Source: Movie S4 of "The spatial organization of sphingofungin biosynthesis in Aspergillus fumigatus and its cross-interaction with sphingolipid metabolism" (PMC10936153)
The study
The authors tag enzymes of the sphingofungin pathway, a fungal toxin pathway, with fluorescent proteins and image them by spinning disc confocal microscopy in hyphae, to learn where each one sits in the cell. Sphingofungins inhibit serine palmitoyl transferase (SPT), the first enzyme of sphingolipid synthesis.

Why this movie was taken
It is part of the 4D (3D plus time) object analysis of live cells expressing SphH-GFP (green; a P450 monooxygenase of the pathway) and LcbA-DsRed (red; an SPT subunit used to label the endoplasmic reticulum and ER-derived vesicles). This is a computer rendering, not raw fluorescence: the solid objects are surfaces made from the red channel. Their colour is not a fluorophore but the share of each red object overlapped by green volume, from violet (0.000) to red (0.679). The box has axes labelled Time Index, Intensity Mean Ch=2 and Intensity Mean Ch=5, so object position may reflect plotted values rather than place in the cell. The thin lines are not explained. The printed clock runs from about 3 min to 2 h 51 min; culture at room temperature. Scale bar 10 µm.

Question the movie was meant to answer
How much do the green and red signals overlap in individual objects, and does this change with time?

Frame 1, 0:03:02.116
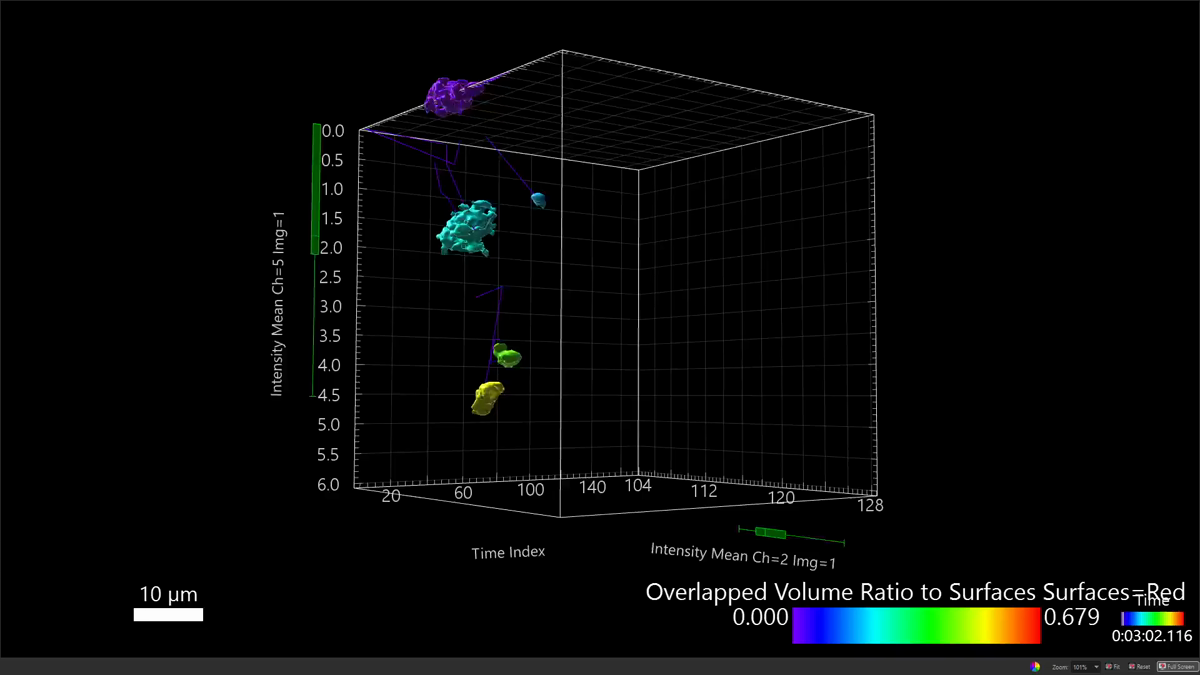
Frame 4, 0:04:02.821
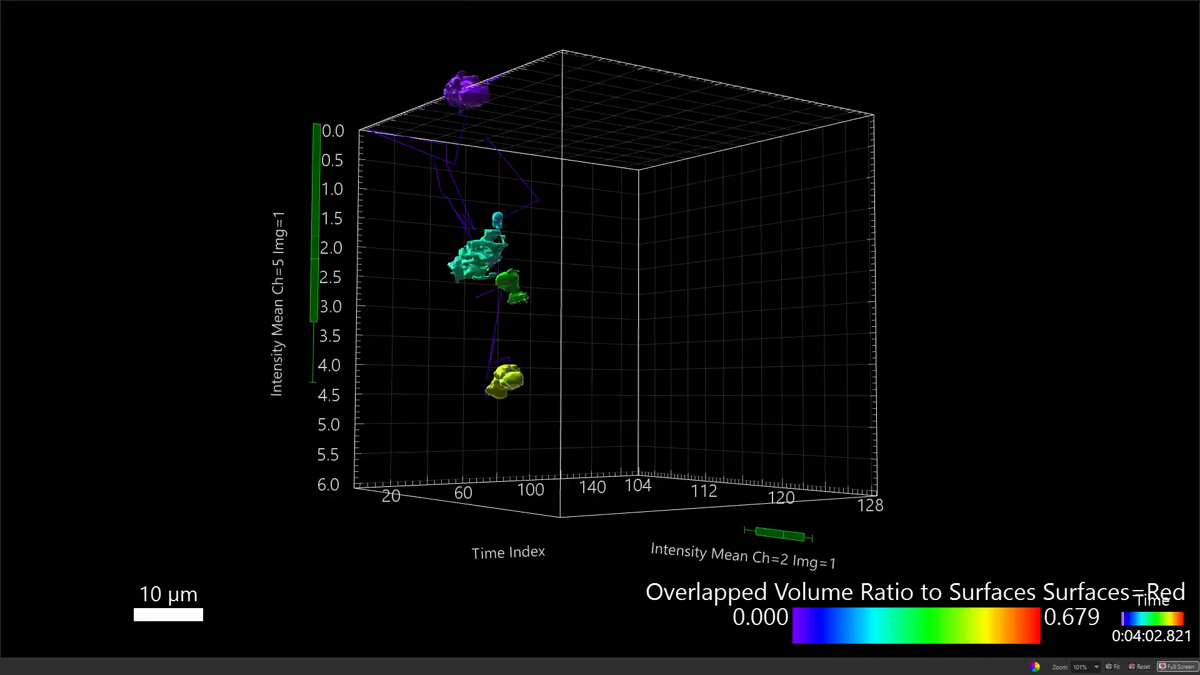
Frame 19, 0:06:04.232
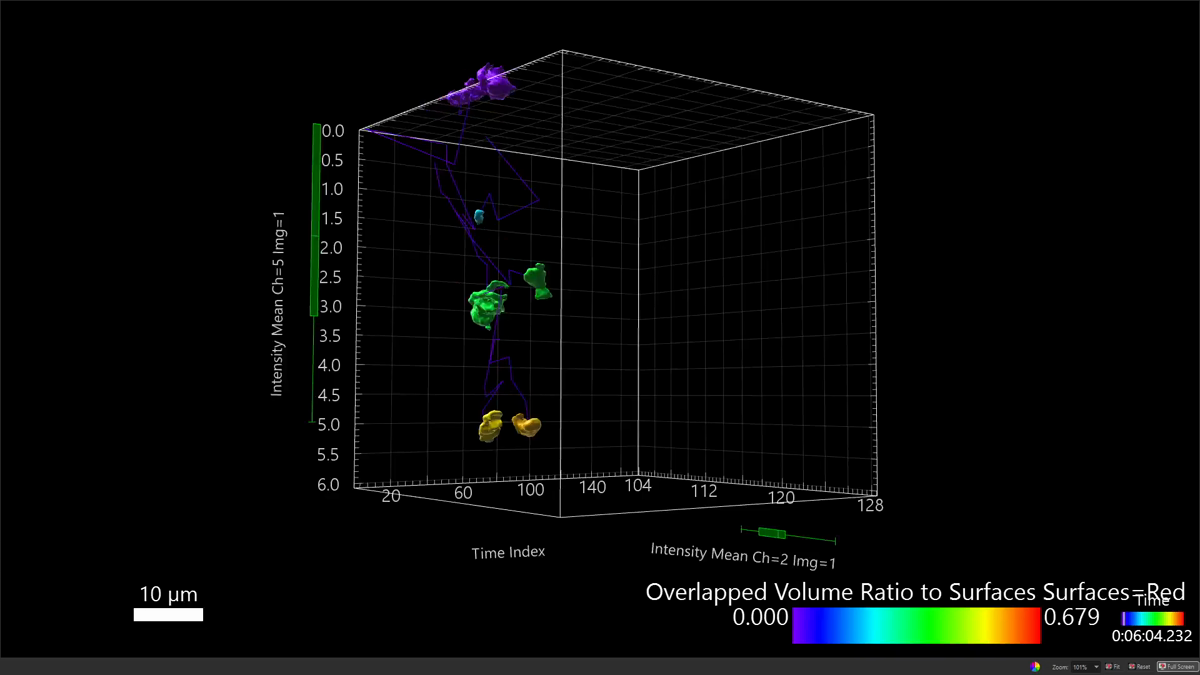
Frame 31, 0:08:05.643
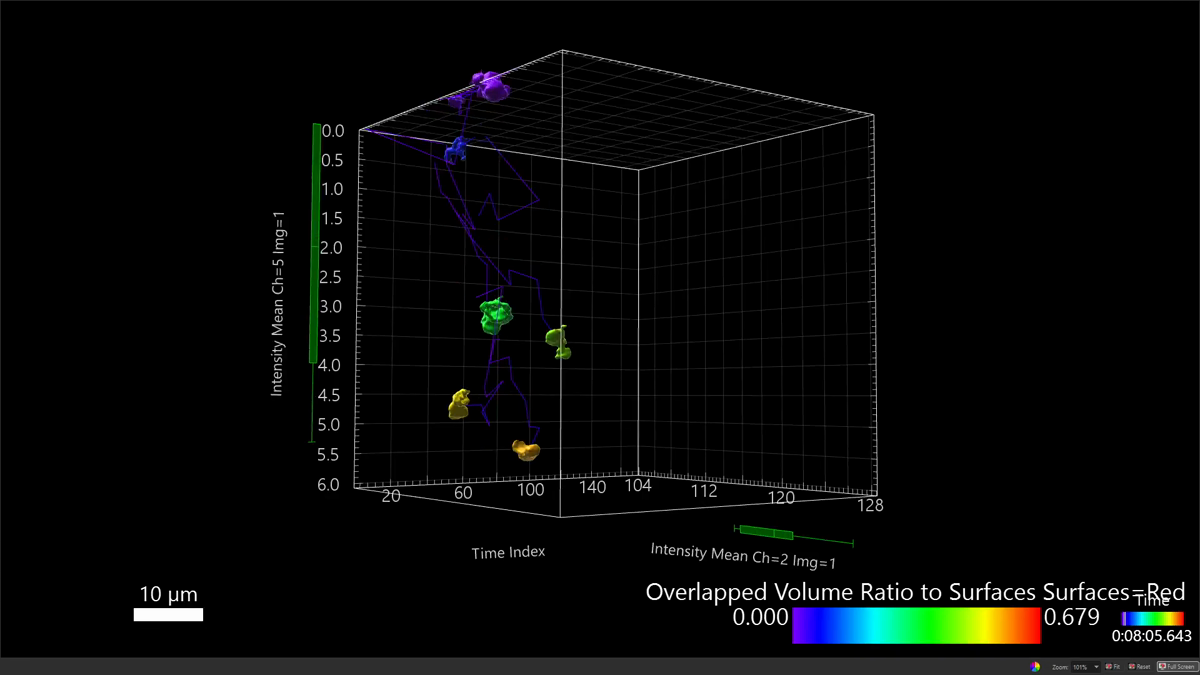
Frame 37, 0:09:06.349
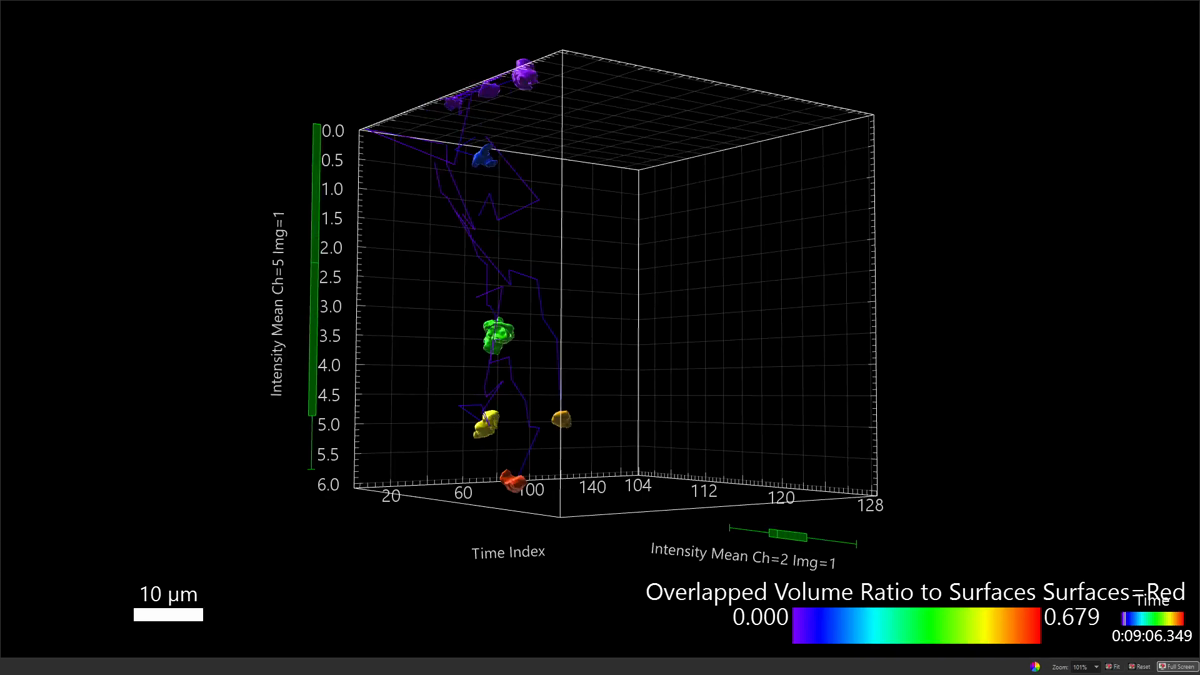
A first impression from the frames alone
LcbA membranes fall into SphH-rich and SphH-free classes from the start. Seen: at 3 min some LcbA bodies have almost no overlap while compact ones have about 0.4 to 0.5. Over the next 14 minutes the rich ones climb above 0.6 and the SphH-free ones stay near zero. Known: fungal P450s are usually ER-anchored, and SPT, the target of sphingofungins, is an ER enzyme, so some mixing would be expected. Inference: SphH may be sorted into ER domains or vesicles, which could keep toxin synthesis away from part of the SPT pool. Neighbouring hyphae with different SphH expression, or weak GFP below threshold, could give the same split.

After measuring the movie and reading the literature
SphH-free SPT membranes are not shown
The rendering does show objects with no overlap beside objects with much overlap, but they grade into one another, it is unsettled which protein the objects outline, and the paper's fluorescence movie shows SphH on nearly all SPT-labelled bodies while its companion rendering does not.

The claim is that SPT (LcbA) membranes come in two classes, rich in or free of the toxin-pathway P450 SphH. The test it needs, raw GFP on each located object, cannot be run on this plot, and the available tests disagree.

Seen: overlaps of 0.00 to 0.54 at 3 min and up to 0.65 by frames 37-91, with others at zero. To frame 320, 93 of 317 object-frames are near zero and 127 of 317 are at 0.3 or more. But a quarter to a half lie between 0.04 and 0.4, and the largest body appears to slide from 0.30 to 0.06. This looks like a gradient with many zeros. The vertical axis adds nothing: Ch5 follows overlap with r=0.96 and a fixed ratio.

Which protein the objects outline is unsettled. The legend says green surfaces, hence SphH; the title suggests red. In raw Movie S1, 165 of 174 LcbA object-frames are mostly SphH-positive and only 2-6 lack it, while 310 of 449 SphH object-frames lack LcbA. Figure 2D agrees. That favours green objects. Against this, rendered Movie S5 shows no visible green on 144 of 292 LcbA-bearing body-frames, S4's share of zeros (29%) lies between the two S1 expectations, and strong bleed correction leaves only 95 of 174 LcbA objects mostly green. In the first frames zero objects also have lower Ch2 than rich ones (116.9 vs 122.5), though later the values agree (118.2 vs 118.3).

I put green objects at 60%, red objects with GFP under threshold at 20%, and red objects truly free of SphH at 12%. None is proved. The cause of the rise and fall is untested; DsRed and GFP both dim, which could explain the fall but not the rise.

The authors already say that SphH and LcbA share a compartment without always overlapping, and infer ER sub-domains and separate microvesicles. Fig 3C rises and falls similarly. Fig S3 adds a caution: LcbA-DsRed shows mainly spots, whereas LcbA-GFP shows rings and wider ER, so absence of red need not mean absence of SPT. The nearest other paper opened places Fusarium toxin P450s in reorganised ER.

What remains is a caution about reading the rendering. Protection of some SPT from toxin synthesis was not tested by anything here.

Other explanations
1. Red objects, zero overlap = GFP below the surface threshold: about 20%. For: movie title; hard thresholds discard much visible signal; early zero objects have lower Ch2 (116.9 vs 122.5); GFP dims. Against: legend.
2. Red objects truly lacking SphH (first reader): about 12%. For: 144 of 292 red-bearing body-frames in S5 without visible green, lower early Ch2, authors' sub-domain reading. Against: 2-6 of 174 in S1; later Ch2 equal; intermediates common. S5 is a projection of thresholded surfaces, so hidden or weak green counts as none.
3. Low-expressing neighbouring hypha: under 5%. S1's two hyphae both have high green fractions on red objects; not testable in S4.
4. Channel misregistration or delay: about 3%, not testable from renderings.

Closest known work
PMC10936153 (source, opened): nearest. Same movies; already says SphH and LcbA separate into ER sub-domains and microvesicles. Left as new: only the counts, the Ch5-overlap redundancy and the doubt over object identity, which are cautions, not biology. PMC5347122 (opened, passages): Fusarium P450s Tri4/Tri1 in reorganised perinuclear and peripheral ER; same idea of toxin P450s in ER, no SPT. Abstracts only: PMC10786393 (overproduced toxin enzymes remodel ER), PMC11796371 (fumonisin self-protection), PMC5200903 (threshold overlap score).

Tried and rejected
Two faulty colour-bar lookups discarded, replaced by a check values. Box-plot extraction discarded: the box was not isolated. Projected red/green cover in S5 discarded: it gave near zero for both colours even where bodies visibly contain both, so it failed its positive control. My first draft's claim that Ch2 is nearly the same in zero and rich objects was wrong for the first frames, and its novel case (SPT in a minority of ER) was lowered after opening Fig S3.

